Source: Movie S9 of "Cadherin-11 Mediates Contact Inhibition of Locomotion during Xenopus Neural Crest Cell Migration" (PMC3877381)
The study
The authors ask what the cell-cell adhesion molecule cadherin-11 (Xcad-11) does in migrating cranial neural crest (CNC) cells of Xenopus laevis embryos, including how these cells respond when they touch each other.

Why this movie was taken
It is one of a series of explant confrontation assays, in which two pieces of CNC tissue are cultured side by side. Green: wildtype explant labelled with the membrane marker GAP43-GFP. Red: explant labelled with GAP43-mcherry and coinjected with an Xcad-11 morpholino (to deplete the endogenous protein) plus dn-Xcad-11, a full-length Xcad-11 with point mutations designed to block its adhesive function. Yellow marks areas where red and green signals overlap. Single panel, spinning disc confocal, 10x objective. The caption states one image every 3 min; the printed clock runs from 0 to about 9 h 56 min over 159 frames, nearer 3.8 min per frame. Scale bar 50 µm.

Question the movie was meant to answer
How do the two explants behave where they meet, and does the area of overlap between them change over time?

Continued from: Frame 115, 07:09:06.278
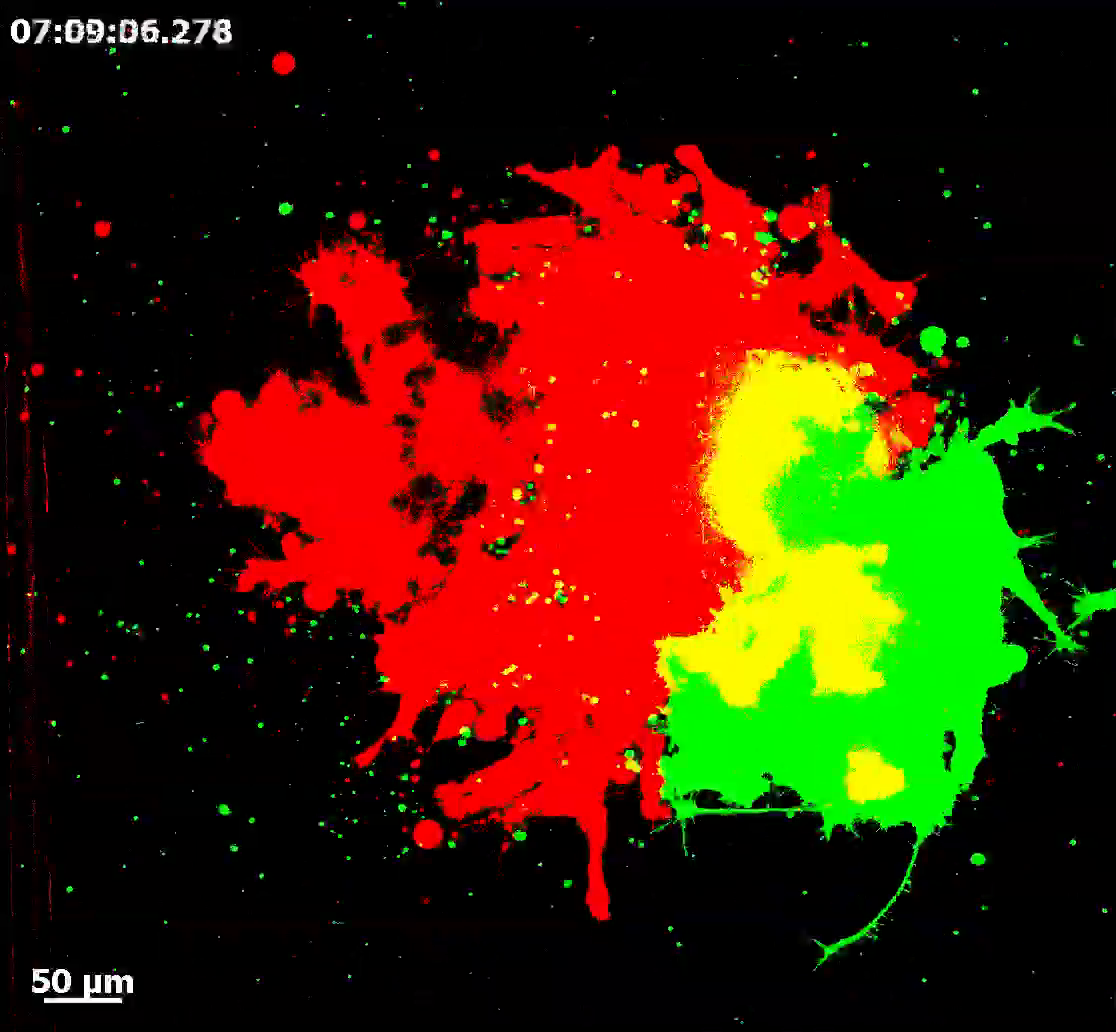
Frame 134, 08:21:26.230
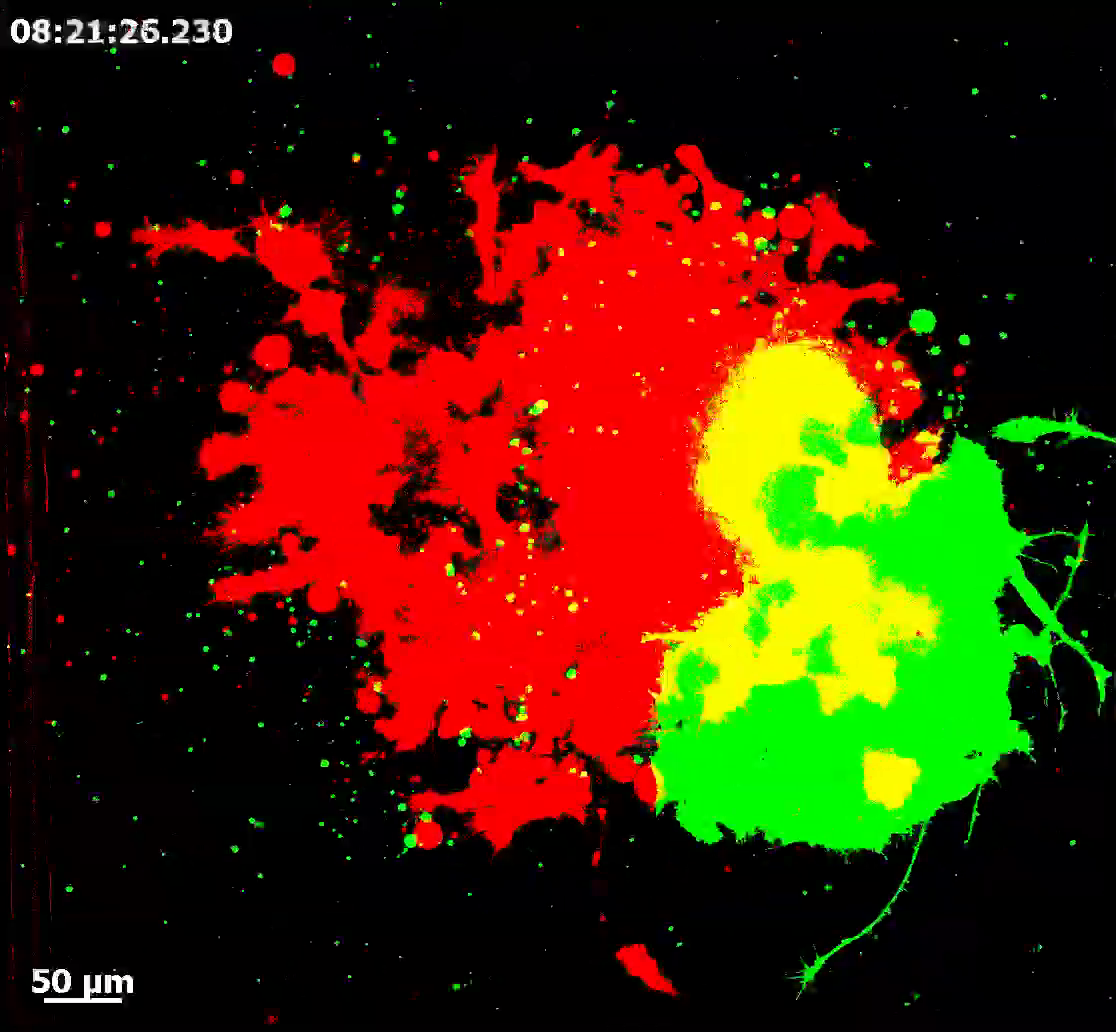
Impaired cells reinvade the wildtype shoulder. The mCherry signal spreads over much of the area that had cleared, mainly by about 7 h 46, leaving only islands of wildtype signal alone. The sorting I described there was therefore transient. The main overlap also reaches about 20 µm deeper but becomes patchier, as if loosely connected cells advance separately, over or under their hosts. Together these changes enlarge the overlap by about a fifth, from roughly 37 to 41% of the wildtype area. The isolated patch shifts only about 10 µm.

The wildtype mass stays motile and coherent. Its marginal gaps close and one free edge advances about 25 µm, which weakens my suggestion that it was loosening. Only after about 8 h 10 does one elongated wildtype cell appear to separate from it.

Impaired cells disperse away from the contact too. One elongated cell pulls in its rear between about 7 h 31 and 7 h 46, leaving a thin strand, probably a retraction fibre, then moves outward. Another cluster draws out its leading cell about 80 µm farther, mostly after 7 h 46. Failed recognition at the border thus coexists with robust motility, although dispersal itself is normal for crest.

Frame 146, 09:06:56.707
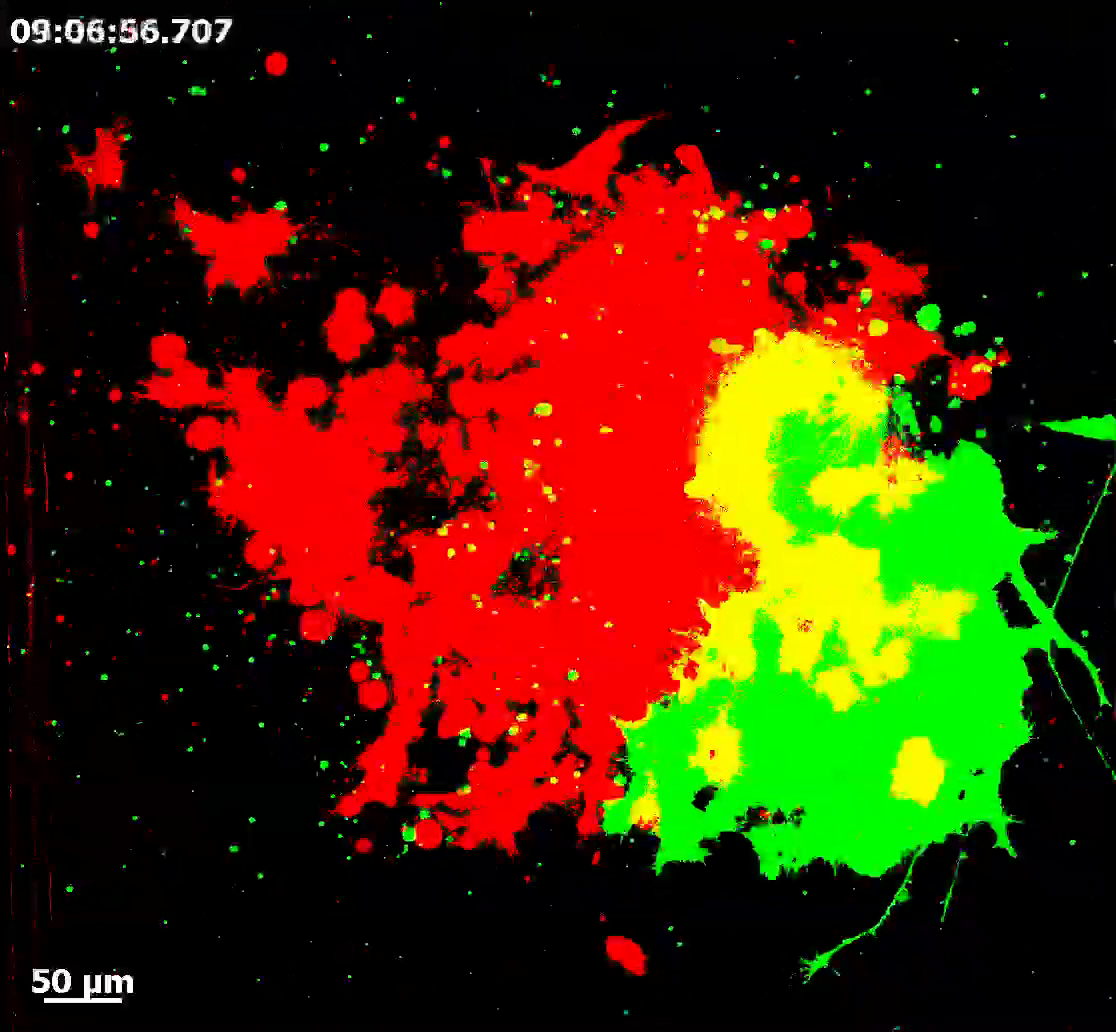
Impaired cells are breaking out of their sheet while the overlap zone keeps turning over without separating. On the far side, the connected cluster fragments from about 8 h 36 into single cells. The leader moves roughly 75 µm in 45 min, nearly 2 µm/min, while it and its follower become star-shaped with several processes and two cells behind them round up. Low cohesion fits, but crest also disperses normally.

At the border, wildtype cells advance about 30 µm past a rounded impaired cell between about 8 h 36 and 8 h 51, so it ends up surrounded by them. Nearby, a cell-sized mCherry patch becomes isolated as the overlap around it clears. Wildtype movement can thus create apparent invaders. The deepest front and the older isolated patch each shift outward another 20 µm or so.

On the shoulder, the wildtype-only area enlarges again, leaving overlap mostly around its rim: reinvasion there is only partly maintained. The separated wildtype cell leaves outward.

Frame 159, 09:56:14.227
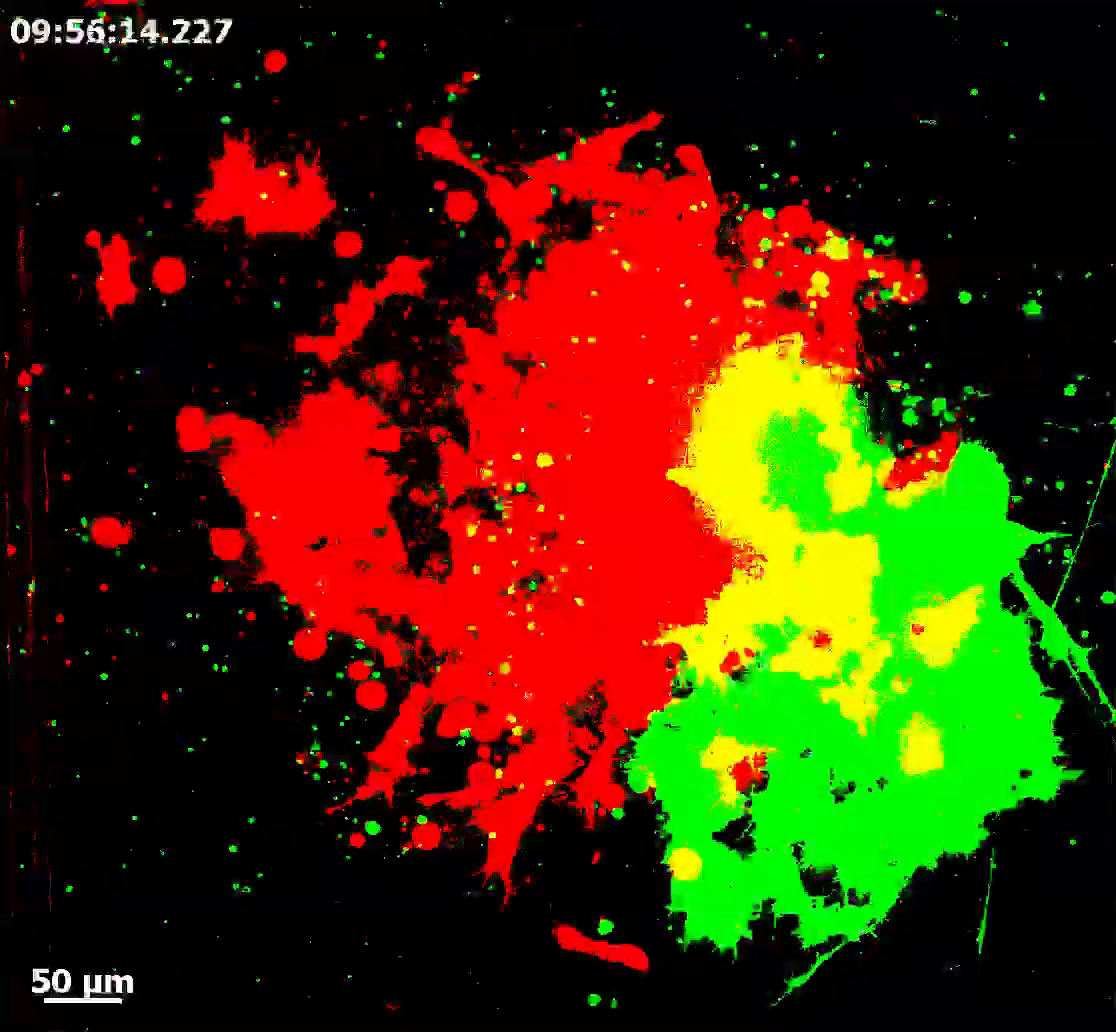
The two explants end the movie still interpenetrated, although they separate at the outer end of one flank. The wildtype edge there withdraws about 35 µm, opening bare substrate and carrying along the rounded impaired cell it had surrounded. This could be surviving contact repulsion or simply outward pull. The deepest invading group detaches from the main overlap by about 9 h 41. Small mCherry-only islands now interrupt wildtype membrane, so some impaired cells probably sit between wildtype cells, though thresholding leaves layering possible elsewhere.

Overlap no longer grows: it slips from about 39 to 34% of the wildtype area as wildtype cells spread over bare substrate. Over nearly 10 h, however, it has risen about eightfold, from a shallow crescent to a deep, patchy zone. In the companion movies, two wildtype explants share at most about 12% of the wildtype area over 5 h, and cells rescued with full-length Xcad-11 about 7% over 8.6 h, so the deep mixing here fits failed recognition without Xcad-11 adhesion.

Wildtype cells advance about 50 µm along one free margin, tearing gaps and partly rebridging a notch, so my description of a coherent mass needs qualifying.

Impaired cells keep dispersing: three detach by about 9 h 14, and the leader exits the field at roughly 2 µm/min, so motility persists.

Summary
Cranial neural crest cells spread on substrate, extend protrusions and disperse. In other work, contact between them triggers repulsion that limits mixing between explants (PMC4552721). Here wildtype cells meet cells whose Xcad-11 adhesion is blocked, so homophilic Xcad-11 binding across the border should be lost.

At 0 h the explants touch along a shallow overlap. Both spread by about 1 h 15, so blocking adhesion spares motility. By 2 h 11 wildtype cells have advanced on one flank, while impaired cells curl around the opposite shoulder and enter the wildtype mass. By 2 h 53 wildtype cells overrun a rounded impaired cell at the border. Overlap reaches about 100 µm from the border by 4 h 42. By 5 h 57 an isolated cell-sized patch moves separately, suggesting active migration.

From about 7 h the overlap turns over: the shoulder partly clears, refills by 8 h 21, then partly clears again. Impaired cells scatter from their far side after about 8 h 36. Wildtype cells stay more connected, although their advancing sheet tears by 9 h 56. The explants finish interpenetrated.

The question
The explants interpenetrate rather than holding a boundary, and their overlap grows. A crescent 20–30 µm deep (0 h) becomes locally about 70 µm deep (2 h 11), then a broad, lobed zone with a detached patch (5 h 57). Overlap area rises from about 2,800 to 17,500 µm² by 6 h and 25,000 µm² by 9 h 07, then slips to 23,600 µm². As a share of the wildtype area it climbs from 14 to 37% by 6 h, peaks near 41% at 8 h 21 and ends at 34%, because wildtype cells spread too.

Companion confrontations give the control. Two wildtype explants rise from 4 to at most 12% in 5 h, against about 35% here at that time, and cells rescued with full-length Xcad-11 reach only 7% in 8.6 h. Morpholino alone reaches 38% in under 4 h, and adhesion-blocked Xcad-11 alone stays near 16–23%. The adhesion-blocked form therefore does not restore a boundary, which suggests that Xcad-11's adhesive function matters. These are single explant pairs that differ in size and starting overlap. Thresholded signal cannot separate mixing from layering, and individual collisions are not resolved, so failed contact repulsion is well supported but not shown cell by cell.

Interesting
1. Impaired cells move through wildtype territory in bursts. The isolated patch travels at about 2 µm/min between 6 h 31 and 6 h 46, then nearly stops. It may wait for gaps or repolarise after contacts. Active movement is likely, although the cell first enclosed at this flank (2 h 53) was overtaken by wildtype cells, so not every invader entered by itself. Mosaic nuclear labels and confocal z-stacks would track individual invaders.

2. The wildtype shoulder repeatedly clears and refills, and a wildtype-only core remains at 9 h 56. Other contact systems may preserve some sorting, such as N-cadherin, which contact inhibition in crest is reported to need (PMC4552721), or Eph/ephrin signalling; or cells may merely change layers. My confidence is low. Blocking each system in the same confrontation, with z-stacks, would distinguish these.

3. Wildtype cells grow thin, side-branched processes up to about 100 µm long (5 h 57, 8 h 21), whereas impaired cells mostly disperse with shorter, broader processes. Xcad-11 adhesion could favour cohesion and long protrusions. The difference is visible, its cause uncertain: wildtype explants in the companion movies sampled bear mostly short spikes, so explant size, quality or time in culture may contribute. Isolated explants of matched size, with Xcad-11 rescue, would test this.

